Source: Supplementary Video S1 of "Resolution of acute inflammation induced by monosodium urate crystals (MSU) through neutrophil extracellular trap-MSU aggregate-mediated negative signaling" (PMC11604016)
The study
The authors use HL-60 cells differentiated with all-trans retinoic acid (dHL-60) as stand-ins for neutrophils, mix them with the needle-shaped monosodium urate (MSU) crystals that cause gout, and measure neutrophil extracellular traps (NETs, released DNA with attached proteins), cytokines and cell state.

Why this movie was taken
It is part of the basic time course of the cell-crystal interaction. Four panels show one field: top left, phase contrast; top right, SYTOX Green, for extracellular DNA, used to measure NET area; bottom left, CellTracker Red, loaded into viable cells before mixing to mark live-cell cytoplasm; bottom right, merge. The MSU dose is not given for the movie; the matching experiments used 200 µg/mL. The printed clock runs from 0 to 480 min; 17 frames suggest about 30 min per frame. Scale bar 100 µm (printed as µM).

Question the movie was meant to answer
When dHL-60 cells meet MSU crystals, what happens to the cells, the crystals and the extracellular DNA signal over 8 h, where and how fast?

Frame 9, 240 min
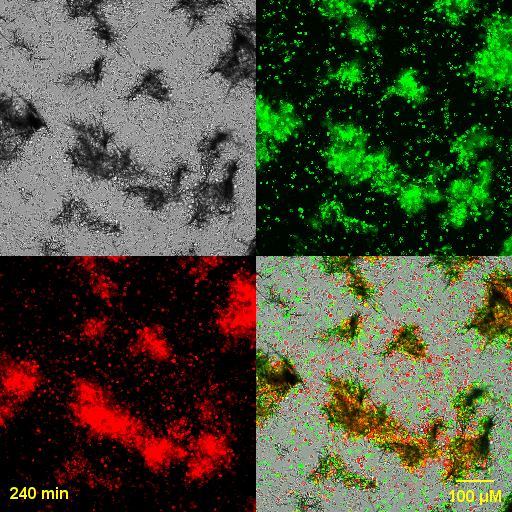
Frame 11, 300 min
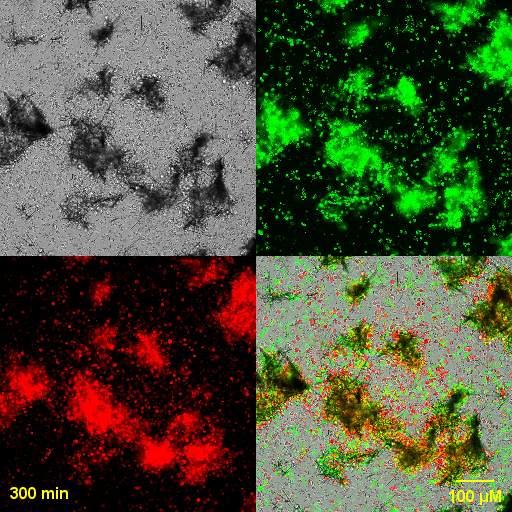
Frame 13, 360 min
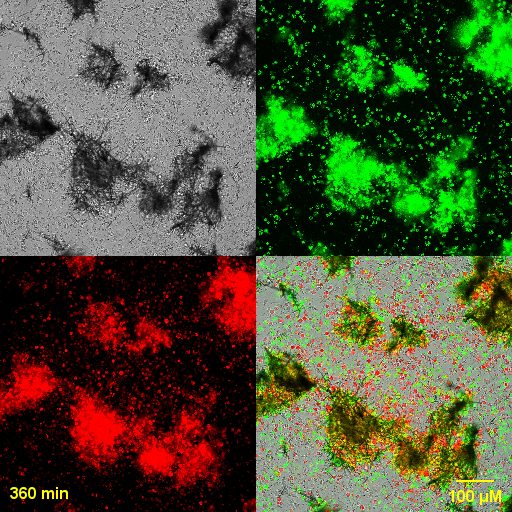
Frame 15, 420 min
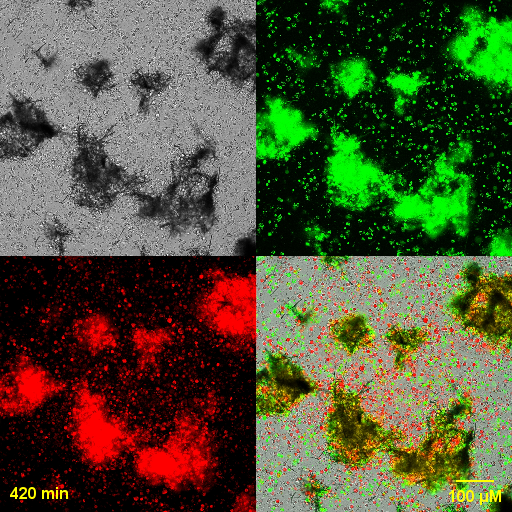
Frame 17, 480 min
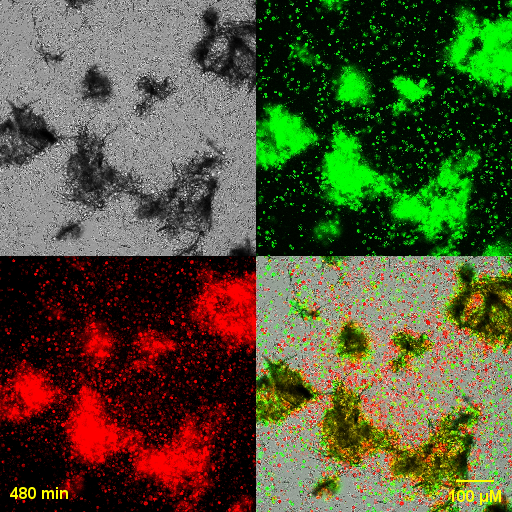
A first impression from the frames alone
A small aggregate loses CellTracker while its SYTOX persists and the large masses keep both. Seen: this island is a solid, bright CellTracker patch from about 150 to 300 min, then looks dimmer, looser and three-lobed from 330 min, while its SYTOX stays intense. The large masses remain bright in CellTracker over the same period, so general bleaching does not explain it. Inference: labelled cells may die and leak dye, or crawl out and leave permeable cells and trapped DNA on the needles. Fate may therefore depend on aggregate size or on the cell-to-crystal ratio. Shape change or thinning in depth is an alternative.

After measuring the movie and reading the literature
Small crystal clump mostly keeps its live-cell dye
One small clump of urate crystals and immune cells seems to lose its live-cell dye after five hours, but its measured dye total stays within about a tenth of earlier levels while the surroundings and the other clumps brighten.

Neutrophil-like cells gather urate needles into clumps. The first reader saw one small clump lose live-cell dye after about 300 min while its DNA stain stayed bright, and suggested that small clumps lose their living cells. The decisive tests (depth stacks, raw unclipped data, a viability dye, cell tracking) cannot be run on this movie, so cause is untested.

What is seen: SYTOX persists and rises (mean 116 at 300 min, 134 at 480 min). The outline becomes more lobed. All four large masses keep both signals. A sustained, large dye loss is not seen in the one island concerned. Its CellTracker total is 129-150 thousand units up to 300 min and 124-150 afterwards. The later frames hold 0.95-0.97 of the 210-300 min total with lawn background, 1.02-1.04 with none and 0.90-0.93 with a local ring, whereas an injected 30% loss gave 0.61-0.62 with lawn background. A peak at 300-330 min and a dip at 360 min make the change look larger.

The surroundings explain most of the impression. Labelled cells in the lawn rise from 114 to 201 spots per 10,000 px, and the contrast of island to surroundings falls from 6.7 to 3.4. The large masses brighten, partly by absorbing other clumps.

Several measurements go against this reading. The island is the only 1 of 6 regions whose red total does not rise: 0.95, against 1.12-2.15 in the other 5. From its 300 min peak it falls 12-15% with lawn background and 17-21% with ring background. Its unclipped red/green ratio holds at 1.20-1.22 until 330 min, then steps to 0.95-1.11. Over 300-480 min that is the steepest fall of the six, though the left-edge mass nearly matches it (0.80-0.81 against 0.82). Over the wider window 2 of 4 large masses fall as much or more (0.78 and 0.81 against 0.84). A falling ratio is therefore not special to the small island, but an end to its gain is.

Dependence on size rests on one island. The neighbour of similar area gains red, but by merging at 330 min, and its total later falls along with SYTOX, so it neither supports nor cleanly refutes the rule. Smaller fragments have low ratios already at 240 min. Rotation, height, focus and recruitment cannot be separated.

The source paper shows CellTracker only at 0 and 4 h (Fig. 1C) and plots NET area, not dye retention. It is also the nearest paper opened; three others gave no match in the passages read. What is left is one island that stops gaining dye: not enough for a finding.

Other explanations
1. Modest real loss by death with dye leak, or by emigration (about 15-20%). For: points (a)-(d) in the observation; red spots in lawn rise 114 to 201 per 10,000 px, frames 8-17. Against: no sustained loss beyond about 10% of the frame 8-11 level; red stays positively correlated with SYTOX inside the island (0.36-0.61); the lawn rise may be settling cells. Death, leak and crawling were not observed.
2. Fate set by aggregate size or cell/crystal ratio (under 5%). One island cannot establish it. The neighbour of similar size rises in mean red (about 1.4-1.55 times, frames 11-17) but gained material by merging. Fragments under about 1000 px mostly have low red/green, already at frame 9 (0.19-0.79), and edge position and sparse cover confound them.
3. Shape, height or focus change: a likely contributor to the frame 11-13 dip. The island rotates and changes outline. Untestable without z-stacks.
4. Bleaching or display rescaling: does not explain a selective change. No repeated frames (successive differences above 26), red floor 0 and green floor steady. Slow gain change is not excluded.
5. Saturation: large-mass gains are underestimated rather than created by clipping; island SYTOX clipping also affects ratios, hence the unclipped version.

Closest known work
PMC11604016 (opened): nearest, same movie. It reports growth of SYTOX-positive aggregates from CellTracker-labelled cells and a plateau in NET area; single islands and CellTracker over time are not followed.
PMC6043642 (passages opened): review; high neutrophil density gives aggregated NETs that dampen crystal inflammation. Same link between density and outcome; no live-dye retention per aggregate in the passages.
PMC3517988 (passages opened): urate crystals bound in NETs; no live per-aggregate course in the passages.
PMC5423591 (passages opened): live NETosis imaging; states that the cell membrane breaks, which makes dye leak plausible; no crystal clumps in the passages.
Left as new: only that 1 of 6 regions fails to gain CellTracker while its SYTOX rises, which is not enough for a finding.

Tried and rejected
Several mask thresholds, three background choices, fixed-circle sums, red-defined area and peak, unclipped-pixel ratios, injected 30% loss, lawn spots, repeated-frame check, red/green against area, and the same measures on 5 other regions. Corrected after this check: an earlier draft said the ratio falls alike 'everywhere' and gave 21-25% from the peak; the per-region ratios differ (0.78-0.99) and the drop is 12-21%. The neighbour no longer counts as a clean counterexample, because it merges.

